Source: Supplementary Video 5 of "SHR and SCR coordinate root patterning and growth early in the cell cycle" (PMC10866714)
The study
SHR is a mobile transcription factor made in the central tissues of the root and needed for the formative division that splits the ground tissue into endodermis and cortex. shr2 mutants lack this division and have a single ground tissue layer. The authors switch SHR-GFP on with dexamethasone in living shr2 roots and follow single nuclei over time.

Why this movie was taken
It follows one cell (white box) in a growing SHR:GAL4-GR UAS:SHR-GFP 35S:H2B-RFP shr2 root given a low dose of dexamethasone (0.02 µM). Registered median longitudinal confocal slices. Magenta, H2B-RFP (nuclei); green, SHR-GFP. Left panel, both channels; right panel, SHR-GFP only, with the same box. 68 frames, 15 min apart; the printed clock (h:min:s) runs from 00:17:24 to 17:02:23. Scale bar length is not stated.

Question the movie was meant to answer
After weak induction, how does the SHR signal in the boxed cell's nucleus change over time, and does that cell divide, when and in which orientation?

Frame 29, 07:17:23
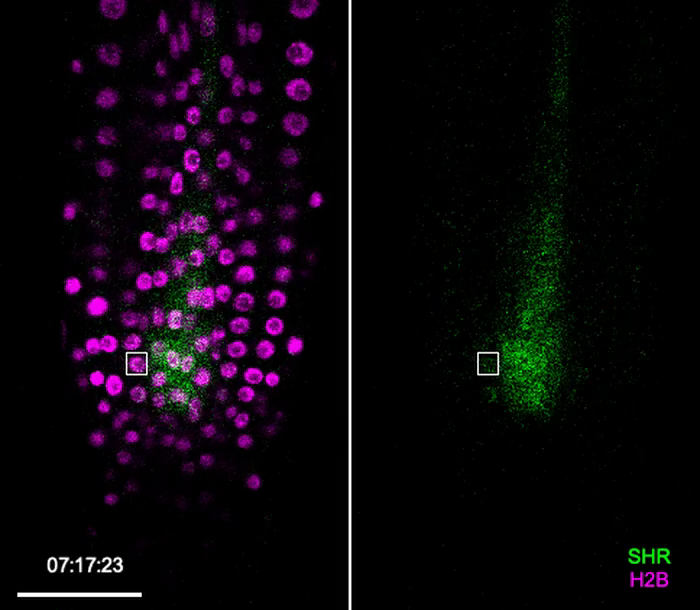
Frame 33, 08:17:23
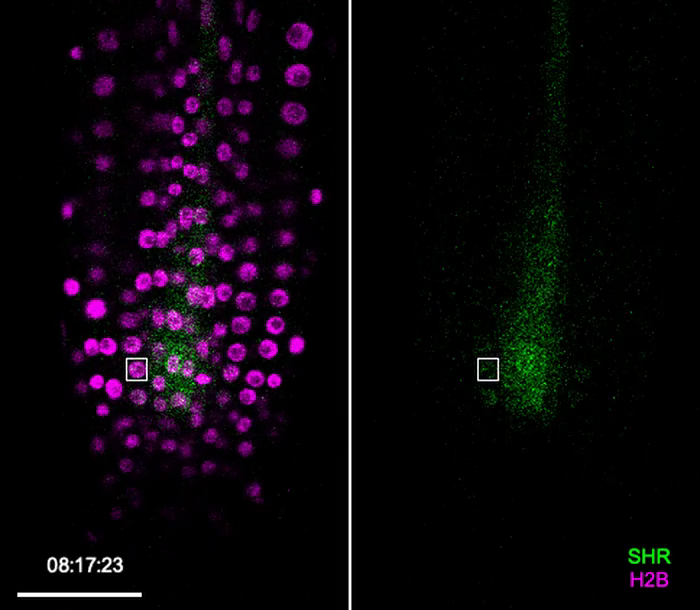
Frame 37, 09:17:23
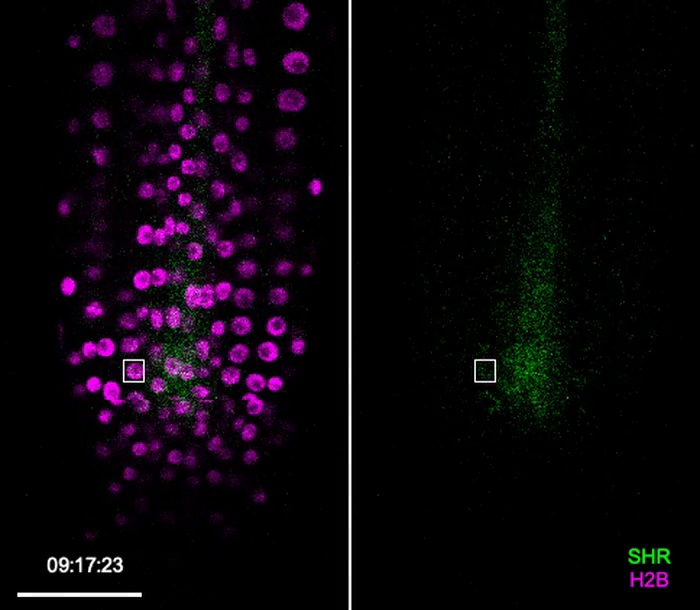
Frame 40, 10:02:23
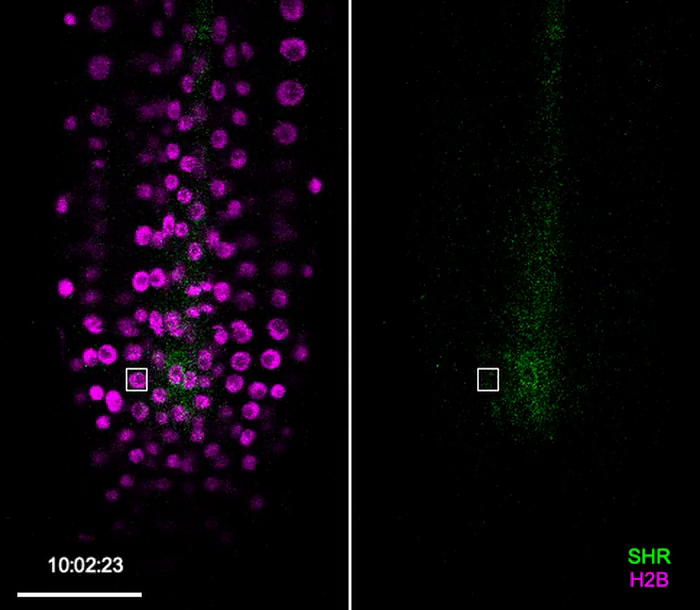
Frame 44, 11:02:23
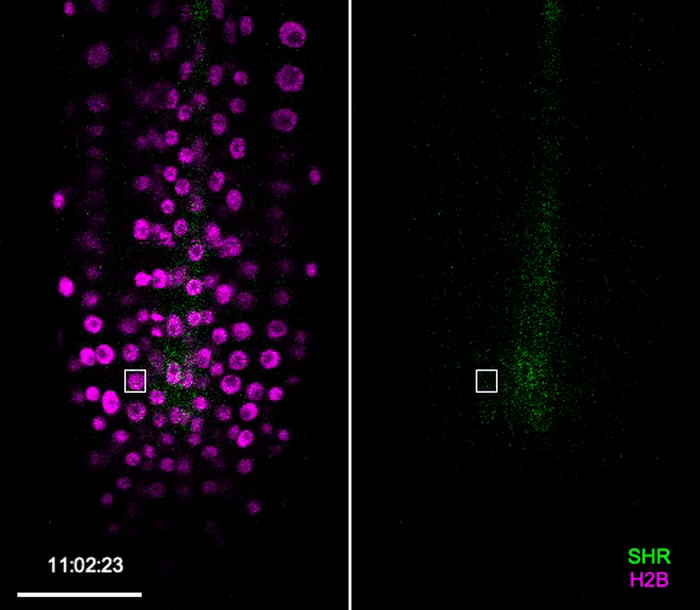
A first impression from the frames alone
The neighbour holding as much or more SHR divides transversely. This nucleus was at least as bright in SHR-GFP as the boxed one from about 07:00 to 10:00. It formed a plate across its file at 13:17 and split lengthwise by 13:32. Peak SHR level alone therefore does not predict orientation, even between adjacent cells. It divided over three hours earlier, so it may have been later in its cycle when SHR arrived. It may instead be a cortex-endodermis initial, which normally divides transversely to renew itself while its daughter divides periclinally. That would make the pair resemble the wild-type sequence. Its identity is unknown.

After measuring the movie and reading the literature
The cell nearest the niche divides across
In one pair of neighbouring root cells given a weak pulse of the patterning protein SHR, the lower cell held at least as much of it but divided across its file, while the upper one later divided lengthwise; the paper already plots this contrast and offers a reason for it.

SHR moves from the central root tissues into the ground tissue and can turn its division by 90 degrees, splitting one layer into endodermis and cortex. In this weakly induced shr2 root the boxed cell makes that formative division. The first reader noticed that the next cell rootward took up as much SHR and yet divided across the file.

What cannot be tested comes first. There is one such pair, in one root, with no wall or niche marker and no filmed birth of either cell, so cause is inferred.

What is seen is sound. Both nuclei can be followed from frame 1, and SHR rises in both from about 04:47. From 06:17 to 10:17 the neighbour averages 26.3 grey levels and the boxed nucleus 22.7; the neighbour is brighter in 9 of 14 frames. The boxed cell rose one or two frames earlier, so I claim parity with a modest excess. At 13:17 the neighbour's chromatin forms a plate 16 degrees from perpendicular to the root axis, then two nuclei stacked along the file. The boxed cell shows side-by-side nuclei at 17:02. A focus shift at frames 44 to 50 leaves slight doubt over identity.

So in this pair peak SHR did not predict orientation. That is not new: Fig. 1d plots a cell 1 with the highest SHR of its file dividing proliferatively while cells 2 and 3 divide formatively, and the authors removed position-1 cells from later analyses. Their main result is that SHR counts early in the cycle.

Two explanations remain and may act together. Position: this is probably the cell beside the quiescent centre. In Video 10, 4 of 6 lowest ground tissue cells divide transversely, one gives a side-by-side then oblique pair, and one does not divide. One transverse case is in the G1/S-synchronised root, where stage alone predicts formative division; Extended Data Fig. 6b also colours lowest cells there as proliferative. Stage: as SHR rose, the neighbour's normalised nuclear size was 0.29 to 0.46 and the boxed cell's 0.03 to 0.16, so the paper's own rule would predict both outcomes. Absolute sizes differ by only about 10%, and single-slice sizes depend on focus. I put position slightly ahead, at 48% against 40%.

The nearest opened paper is the source itself. What is left is one more pair, at low dose. A side result: the Video 5 caption says the boxed cell divides proliferatively, whereas the pixels and Fig. 1f,g show a formative division.

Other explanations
1. Cell-cycle stage: the neighbour was past the sensitive early window when SHR arrived; about 40%, and may act together with position. For: parent-only normalised nuclear size while SHR rose (frames 19-31) was 0.29-0.46 in the neighbour and 0.03-0.16 in the boxed cell, so only the boxed cell was in the first quarter that the paper finds decisive; with the daughter included the neighbour was 0.62-0.70. It divided about 8.5 h after SHR onset, against about 12 h. Against: absolute areas differ by only about 10% (216 against 198 px) and were equal at frames 1-6; single-slice sizes depend on focus, and the scaling is relative to each cell. 2. Not ground tissue, or signal from another layer; about 8%. For: dimmer H2B, focus shifts. Against: sharp nuclear SHR, file alignment. 3. Nucleus swap at frames 44-50; about 4%. Against: same place before and after, gradual return.

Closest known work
PMC10866714 (source, opened): nearest; same contrast at 10 uM dex and the early-cycle rule. Left as new: one further pair at 0.02 uM, with SHR nearly gone at mitosis. PMC10095808 (opened at passages): WOX5, AN3, SHR and SCR in initial divisions; wox5 roots have more divided initials, so niche signals restrain that division; no live SHR-to-orientation pair. PMC7768756 (not opened, abstract only): BAM1/2 receptors needed for SHR-dependent formative divisions. PMC3841101 (not opened, abstract only): SCR-RBR and quiescence in the niche.

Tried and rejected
Stele glare as the neighbour's green: rejected by the radial profile. Boxed-cell green spike at frame 38: box pixels from a misplaced box. Scan-line glitch as the plate: rejected, since two nuclei persist at frames 55-60. Earlier birth as a clock: none seen. Two scripts stopped partway and were rerun. My first draft read the size gap as small evidence for stage and missed the side-by-side pair in the G1/S root; both corrected.

